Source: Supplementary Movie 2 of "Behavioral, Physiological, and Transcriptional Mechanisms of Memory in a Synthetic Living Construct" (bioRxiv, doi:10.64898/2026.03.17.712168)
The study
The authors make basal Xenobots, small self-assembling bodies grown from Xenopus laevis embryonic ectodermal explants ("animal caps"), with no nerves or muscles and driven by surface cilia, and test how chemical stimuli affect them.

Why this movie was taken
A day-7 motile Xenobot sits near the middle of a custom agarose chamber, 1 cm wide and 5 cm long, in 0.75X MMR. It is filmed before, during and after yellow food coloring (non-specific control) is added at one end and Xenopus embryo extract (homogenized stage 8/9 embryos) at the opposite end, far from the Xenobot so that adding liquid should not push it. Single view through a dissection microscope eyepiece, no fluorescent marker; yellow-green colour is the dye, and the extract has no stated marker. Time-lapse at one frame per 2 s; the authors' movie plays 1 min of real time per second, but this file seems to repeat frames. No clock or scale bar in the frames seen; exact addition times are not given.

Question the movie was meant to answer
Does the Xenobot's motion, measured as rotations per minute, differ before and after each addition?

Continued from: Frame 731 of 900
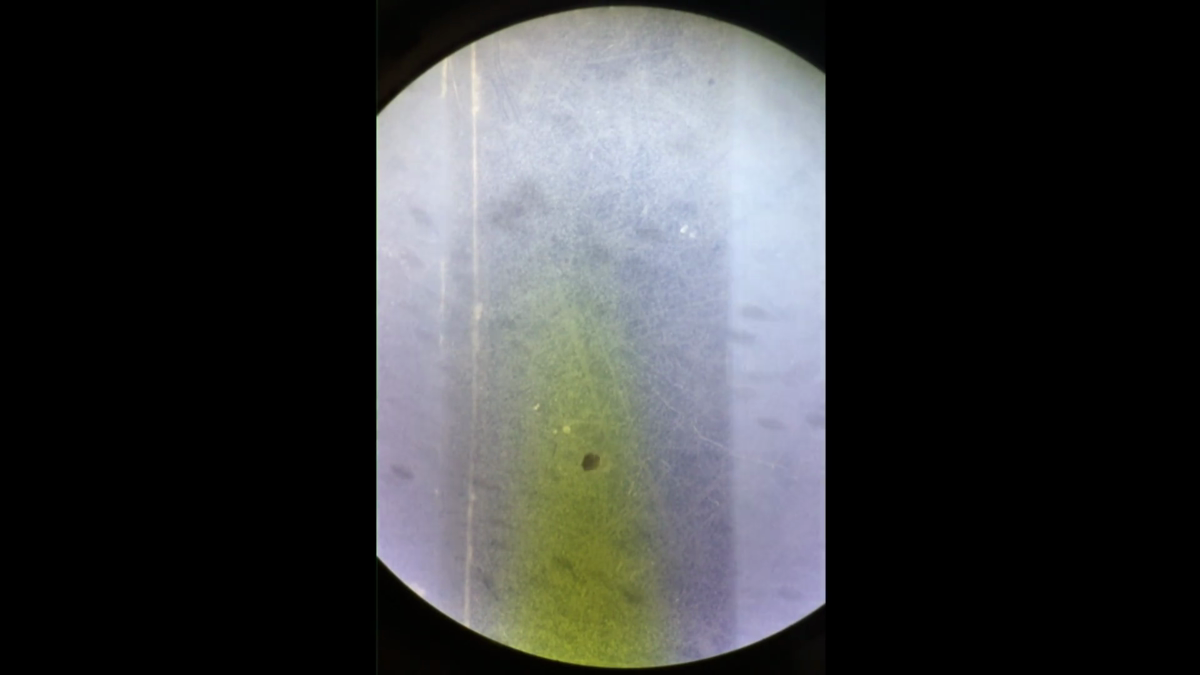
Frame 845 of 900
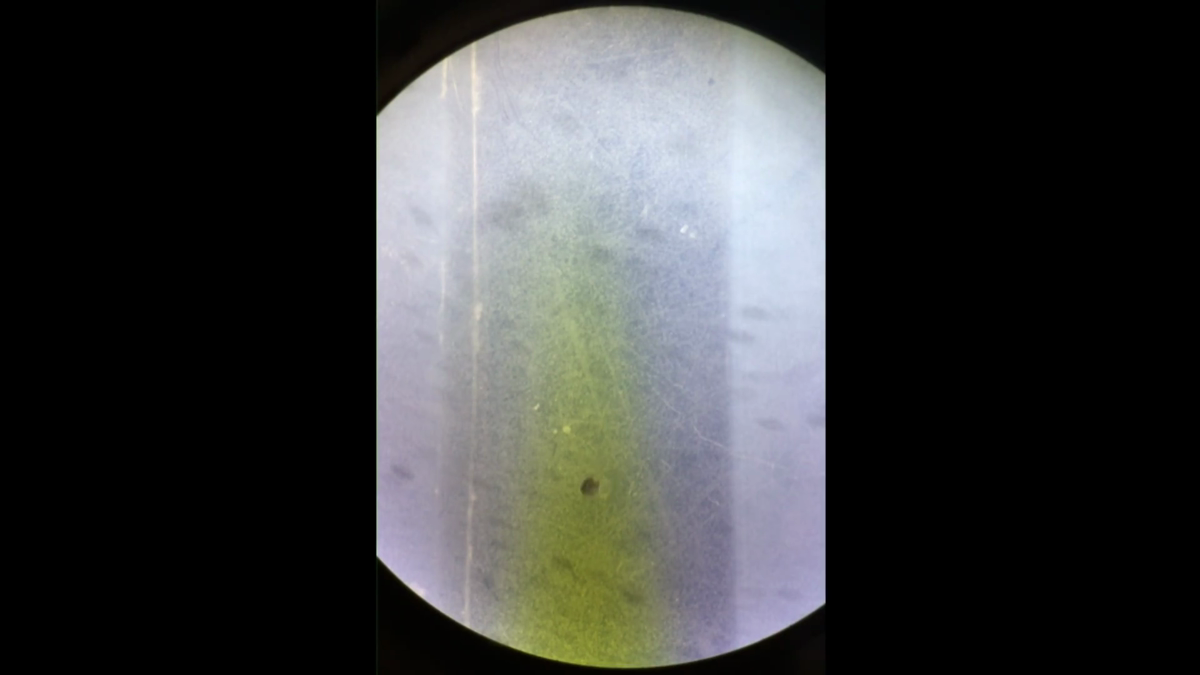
The Xenobot is still circling and still quickening, so its multiciliated cells seem to keep delivering extra torque. It makes about nine counterclockwise loops, shortening from about 13 to just over 12 file frames each, or roughly 2.3 to 2.4 rotations per minute if no frames repeat. The loop is still a little over 0.5 mm wide, so it covers the same circle in less time than before.

The loop slides about 1 mm toward the dye end at an even pace, while the dye front creeps about 2 mm the opposite way. At about 0.11 mm per turn, the drift still keeps step with the spin as it did before any addition. Rolling or dragging against the floor is therefore a better explanation than return flow or avoidance of extract.

The pale disc still accompanies the bot without turning with it, as an optical image would. The acceleration has continued without a break through the time when extract probably reached the skin. Contact remains unseen, so extract may add to the rise but cannot be shown to do so.

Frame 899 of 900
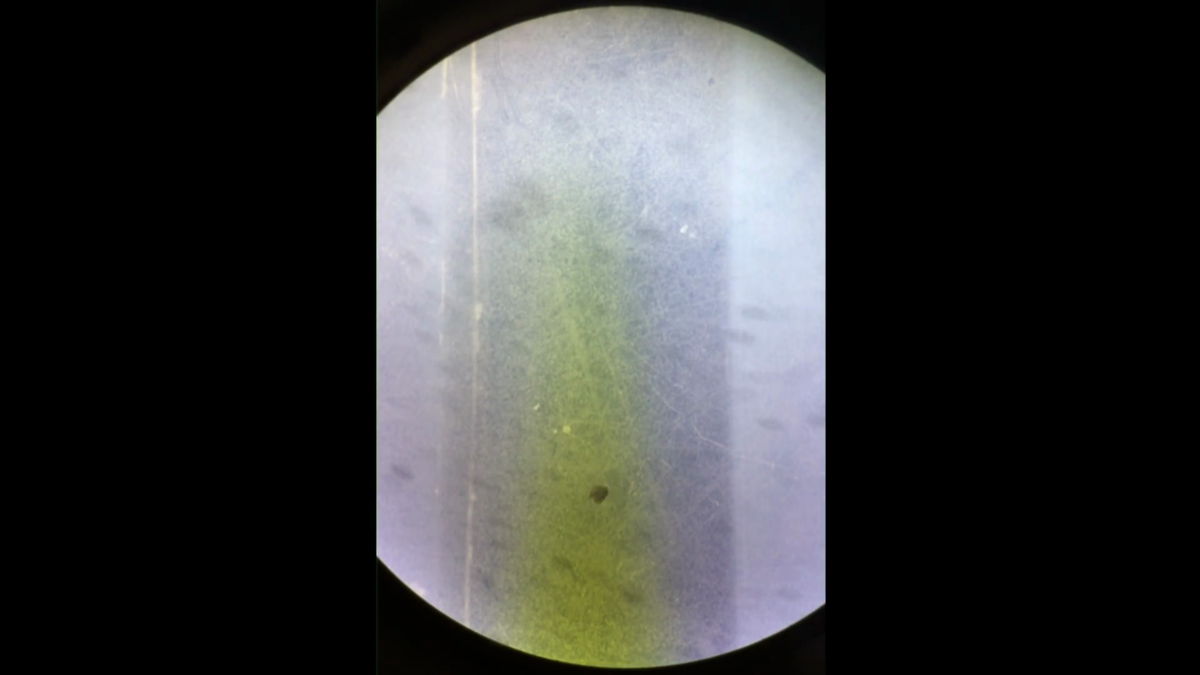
The Xenobot is circling at about 1.7 times its baseline pace as the recording ends, and it has not levelled off. It makes about 4.5 counterclockwise loops at about 12.1 file frames each, near 2.5 rotations per minute if no frames repeat, against 1.45 before either addition. Loops of this length bring the same place and outline back about every 36 file frames, after three turns. Body and path stay locked, so the cilia still act as one fixed pattern of thrust, only more strongly or against less drag.

The loop keeps its width of a little over 0.5 mm and drifts toward the dye end by about 0.1 mm per turn, while the dye front advances about 1 mm the other way. There is thus no visible shift to straighter travel, no halt and no change in turning direction.

Higher ciliary beat frequency, perhaps through calcium or serotonin, would fit a lasting change. But the rise began after dye addition and before extract, runs smoothly through both contacts, and could also come from slow warming, so this movie alone cannot assign the cause.

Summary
The Xenobot is a nerveless ball of frog epidermis that, from other work, swims on multiciliated cells. It circles counterclockwise throughout, on a loop that stays 0.5-0.55 mm wide, and its body orientation stays locked to its position on the loop. Its thrust is therefore probably fixed in the tissue. Times assume 2 s per file frame; if frames repeat, absolute rates change but their ratio does not.

Before any addition it turned at a flat 1.45 rotations per minute (frames 9-150) and slid about 0.5 mm along the chamber. Food coloring appeared at about 5 min (frames 155-169), and from about then the turning quickened smoothly. Extract went in at the far end at about 10 min (frame 301), with its main cloud entering at about 11.6 min (frame 349). Dye reached the skin at about 13 min (frames 381-401), and the extract's fading edge reached the bot's level at 16-17 min. The rate kept rising, to about 2.5 by 30 min. The bot ended about 6 mm closer to the dye end than it began, over 4 mm of it after frame 349.

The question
Yes, rotation differs, but not as a step at either addition. It averages about 1.45 rotations per minute before dye and about 1.55 between dye and extract, where it climbs from 1.5 to nearly 1.7. After extract it averages about 2.1, climbing from 1.7 to 2.5. The rise begins near dye addition, well before extract, and is only slightly steeper for a few minutes after extract enters (frames 300-420), before its visible cloud reaches the bot. A plain before-and-after comparison would credit extract with a trend that was already running.

The movie cannot assign the cause. Dye or its solvent ahead of the visible edge, disturbed liquid, extract and slow warming under the lamp all remain possible. This is one bot, and dye and extract were never tested apart.

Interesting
1. The bot speeds up 1.7-fold while its loop barely changes size, so turning and thrust rise together. That points to stronger or faster beating everywhere, or less drag, more than to a changed pattern of coordination. In the companion movie with extract placed close by, small loops opened into a wide arc, which did not happen here. I am confident of the speed-up and unsure of the mechanism. Dye alone, extract alone, plain medium and temperature logging, with high-speed ciliary imaging and serotonin-receptor blockers, would separate these.

2. The drift toward the dye end stays near 0.1 mm per turn from baseline to the end, so it scales with the spin. Rolling or rubbing on a slightly tilted floor fits better than avoidance of extract or a current. I am fairly sure it is not avoidance, because it precedes both additions. Levelling or tilting the chamber, swapping ends and tracking beads beside immotile bots would test it.

3. The bot neither stops nor turns away in dense dye and probable extract, and shows no distinct event when either reaches it. Perhaps the extract was too dilute by then, or stayed above the bot in a surface layer. Labelled extract, viewed from the side, would show when and how much reaches the skin.

